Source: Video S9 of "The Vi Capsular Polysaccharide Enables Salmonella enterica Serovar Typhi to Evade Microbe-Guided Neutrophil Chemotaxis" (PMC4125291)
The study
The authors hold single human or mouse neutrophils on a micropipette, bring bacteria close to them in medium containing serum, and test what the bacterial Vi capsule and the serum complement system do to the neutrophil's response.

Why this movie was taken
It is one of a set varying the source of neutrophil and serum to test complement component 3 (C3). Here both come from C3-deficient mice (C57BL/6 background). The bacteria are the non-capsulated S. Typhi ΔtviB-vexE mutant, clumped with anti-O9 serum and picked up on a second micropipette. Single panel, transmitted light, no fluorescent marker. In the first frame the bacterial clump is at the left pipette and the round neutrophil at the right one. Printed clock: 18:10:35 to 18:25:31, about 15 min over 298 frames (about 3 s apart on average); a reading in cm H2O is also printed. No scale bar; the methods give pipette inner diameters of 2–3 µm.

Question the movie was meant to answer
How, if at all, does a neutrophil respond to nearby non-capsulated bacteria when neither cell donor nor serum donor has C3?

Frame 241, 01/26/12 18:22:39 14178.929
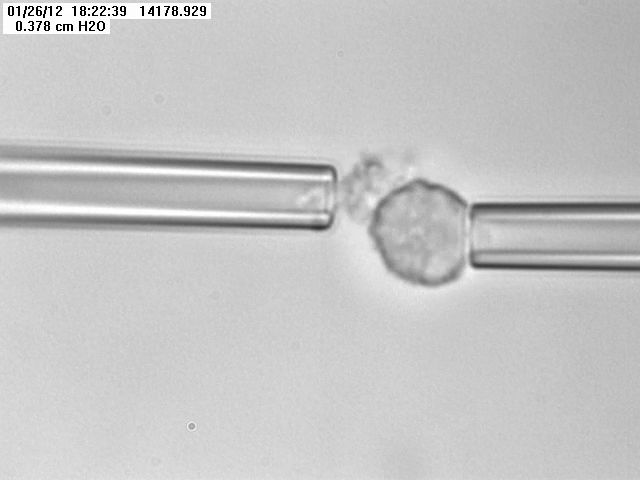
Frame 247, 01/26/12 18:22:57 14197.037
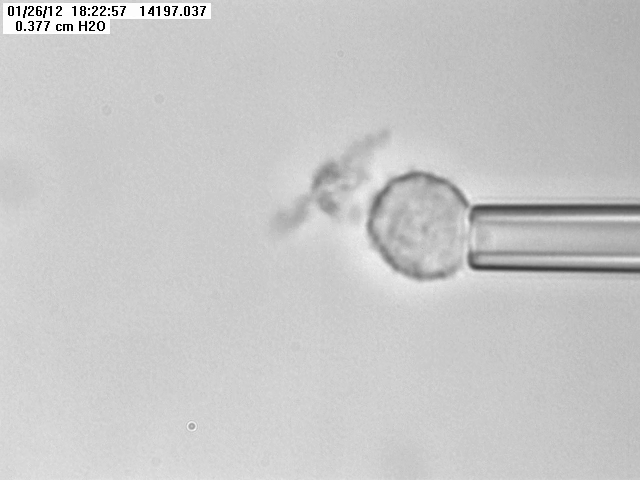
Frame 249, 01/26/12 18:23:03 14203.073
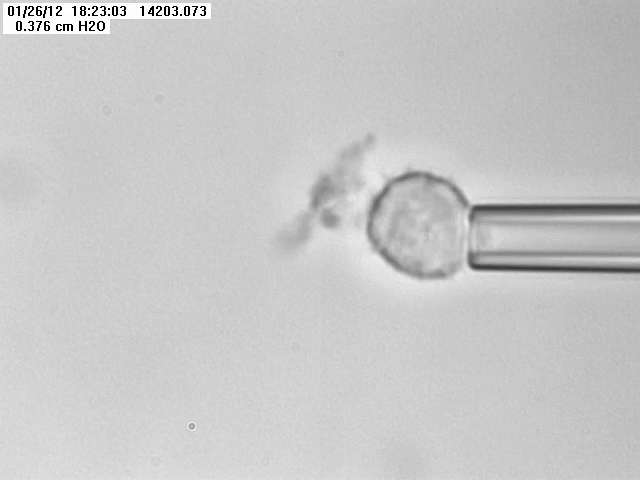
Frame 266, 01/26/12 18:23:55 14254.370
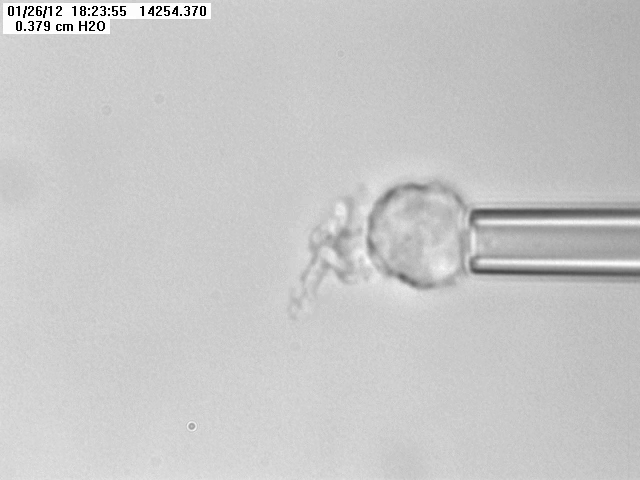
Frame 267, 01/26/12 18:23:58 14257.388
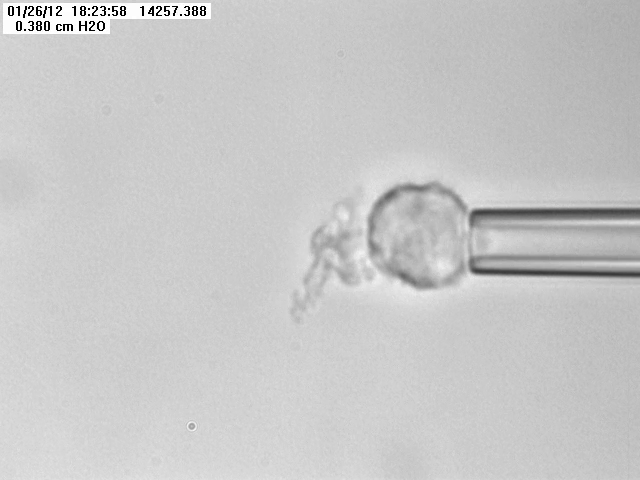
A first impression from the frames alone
The cell surface becomes rough all round soon after the bacteria are brought to apparent contact, and stays rough after they leave. Frames: before contact the cortex makes only transient facets and dents and returns to a nearly smooth contour (frames 208-213). After the clump is brought to apparent contact (about frame 217) the outline becomes uneven by frame 230. It is scalloped on several sides by frames 238-241 and does not become smooth again, even once a gap opens (294-298). The change looks more like a step near contact than a steady drift. Inference: contact, perhaps through anti-O9 and Fc receptors, may switch on cell-wide, unpolarised actin ruffling that lacks the local focus needed for a cup when C3 fragments and C5a are missing. Slow priming by holding, or bacterial products at close range, could also do this.

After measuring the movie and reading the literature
Neutrophil outline roughens in bouts, before touch too
In one mouse neutrophil lacking complement C3 the outline does get rougher late in the movie, but two similar bouts of roughening had already come and gone while the bacteria were still clearly separated, so touch cannot be named as the trigger, and what does drive it is untested.

What could not be tested comes first: the paper has no movie of a cell held equally long without bacteria, none touched by an empty pipette, no Fc-receptor block and no actin marker. Cause is therefore untested, and everything below rests on one cell.

The first reader saw a C3-deficient mouse neutrophil become rough all over soon after a bacterial clump was brought to it, and proposed that touch, perhaps through the antibody on the clump, switched on ruffling over the whole cell.

The late roughness is real. Median unevenness of the traced edge is 0.31 pixel in frames 1-114 and 0.77 in frames 266-291, in good pipette focus for most of that window, with small projections on sides facing away from the clump. It does not resolve before the movie ends.

The timing does not single out contact. Two of the three main bouts came earlier, at frames 119-142 (0.64) and 155-177 (0.60), with the clump clearly separated, and the cell then smoothed (0.30 at 180-212). After the clump arrived it stayed fairly smooth (0.37 at 217-229) before rising to 0.62. A step at 217 fits worse than one at 227-228, which hardly beats a line; a two-step fit puts the first rise at frame 113. At 230-241 the unevenness is mostly a point on the clump side. A contrast change at 213-214 exaggerates the apparent onset, and touch itself is unproven.

Some results count against a purely ordinary reading. The last bout is the largest and does not end; with finer detail kept, 230-247 already exceeds the earlier bouts. All bouts follow the clump being moved nearer. In Video S13 a C5a-receptor-deficient cell held for about 13 minutes stayed smooth (0.26-0.39 in every measured window), so holding time alone is not enough. That movie also cuts against touch: the clump lay beside or against the cell without roughening it until a phagocytic protrusion, after which it reached 1.42. None of five movies repeats S9's condition.

The source paper does not discuss roughness in the passages read, but shows it: a spiky mouse neutrophil before and after being picked up in Figure S2A, and an uneven, spiky cell with the clump at a distance in Figure 3A, the same C3-deficient condition. In published single-cell work, antibody-coated beads cause adhesion and local engulfment.

The best reading is bout-like ruffling that does not need touch to start, probably spontaneous or from handling (about 0.55). A bacterial cue at a distance is possible (0.25). An effect of close approach that makes the last bout lasting is not excluded (about 0.1).

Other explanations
1. A C3-independent soluble cue from the bacteria acting at a distance, giving non-directed ruffling (about 0.25). For: all 3 main bouts follow the move nearer at about frame 66, and the largest follows closest approach. Against: about 50 frames pass before the first bout, and the cell is quiet at 180-212 with the clump still in view. Not excluded.
2. Contact through anti-O9 and Fc receptors (about 0.15, mainly as an added effect on the last bout). For: agglutination with rabbit anti-O9 is in Methods; the last bout is the largest and lasts; S13 became rough after engulfment (1.42 px), so contact followed by uptake can be followed by roughness. Against: 2 bouts precede apparent contact, no step at 217, no adhesion or cup, contact uncertain, S13 smooth during close range before uptake, and its late ruffles are mainly on the bacterial side. Antibody-coated beads gave human neutrophil adhesion and local engulfment.
3. Focus or imaging artefact for the whole effect (about 0.05). For: contrast change at 213-214; focus changes at 248-266 and 292-298. Against: high roughness in well-focused 230-247 and 267-291, projections visible by eye. It does affect the apparent onset.
4. Aspiration pressure change: disfavoured; printed reading 0.376-0.381 cm H2O in the frames supplied.

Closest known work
Nearest: PMC4125291 (source; opened): rough mouse neutrophils without contact in Figs 3A, S2A, S3A; same preparation, but unremarked and not followed over time. Left as new: only the time course in 1 cell, with 2 reversible bouts and a last unresolved one.
PMC4466529 (opened by passages): same single-cell method, human cells; antibody-coated beads draw no chemotaxis but do cause adhesion and phagocytosis. Same: antibody target, no chemotaxis. Differs: human cells, beads, enforced contact, local engulfment.
PMC9822988 (opened by passages): IgG- or C3b-coated beads give a cup on contact and the cell body gradually resumes a sphere; differs from lasting all-round roughness.
PMC3029235 (opened by passages): modelling of antibody v zymosan uptake with a local lamella; no global roughening in passages read.
PMC5445147 (opened by passages): complement-mediated chemotaxis at a distance; sets recognition on physical contact apart.
PMC8544890 (seen in search only): S. Typhimurium outer-membrane mutants change neutrophil chemokinesis without contact; a lead for rival 1.

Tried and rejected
A step at contact was tested against a line, a hinge and two steps; not favoured. The circular-shift comparison (217-298 roughest of 298 shifts, 0.26 px) supports 'late is rougher' but not contact as cause. Eighteen settings of sector, order and smoothing: both earlier bouts stand above frames 1-114 in all 18; whether 230-247 exceeds them depends on order; 266-291 exceeds them in nearly all. Steady roughening with holding time as a sufficient cause: weakened by the smooth S13 cell, so its probability was lowered. First S13 tracing locked onto the wrong object and was discarded; the corrected tracing overlays correctly in the frames shown and detects the obvious late ruffling, serving as positive control. S7, S10 and S11 judged by eye only. Two searches for spontaneous or uniform-stimulus neutrophil ruffling found no direct match.

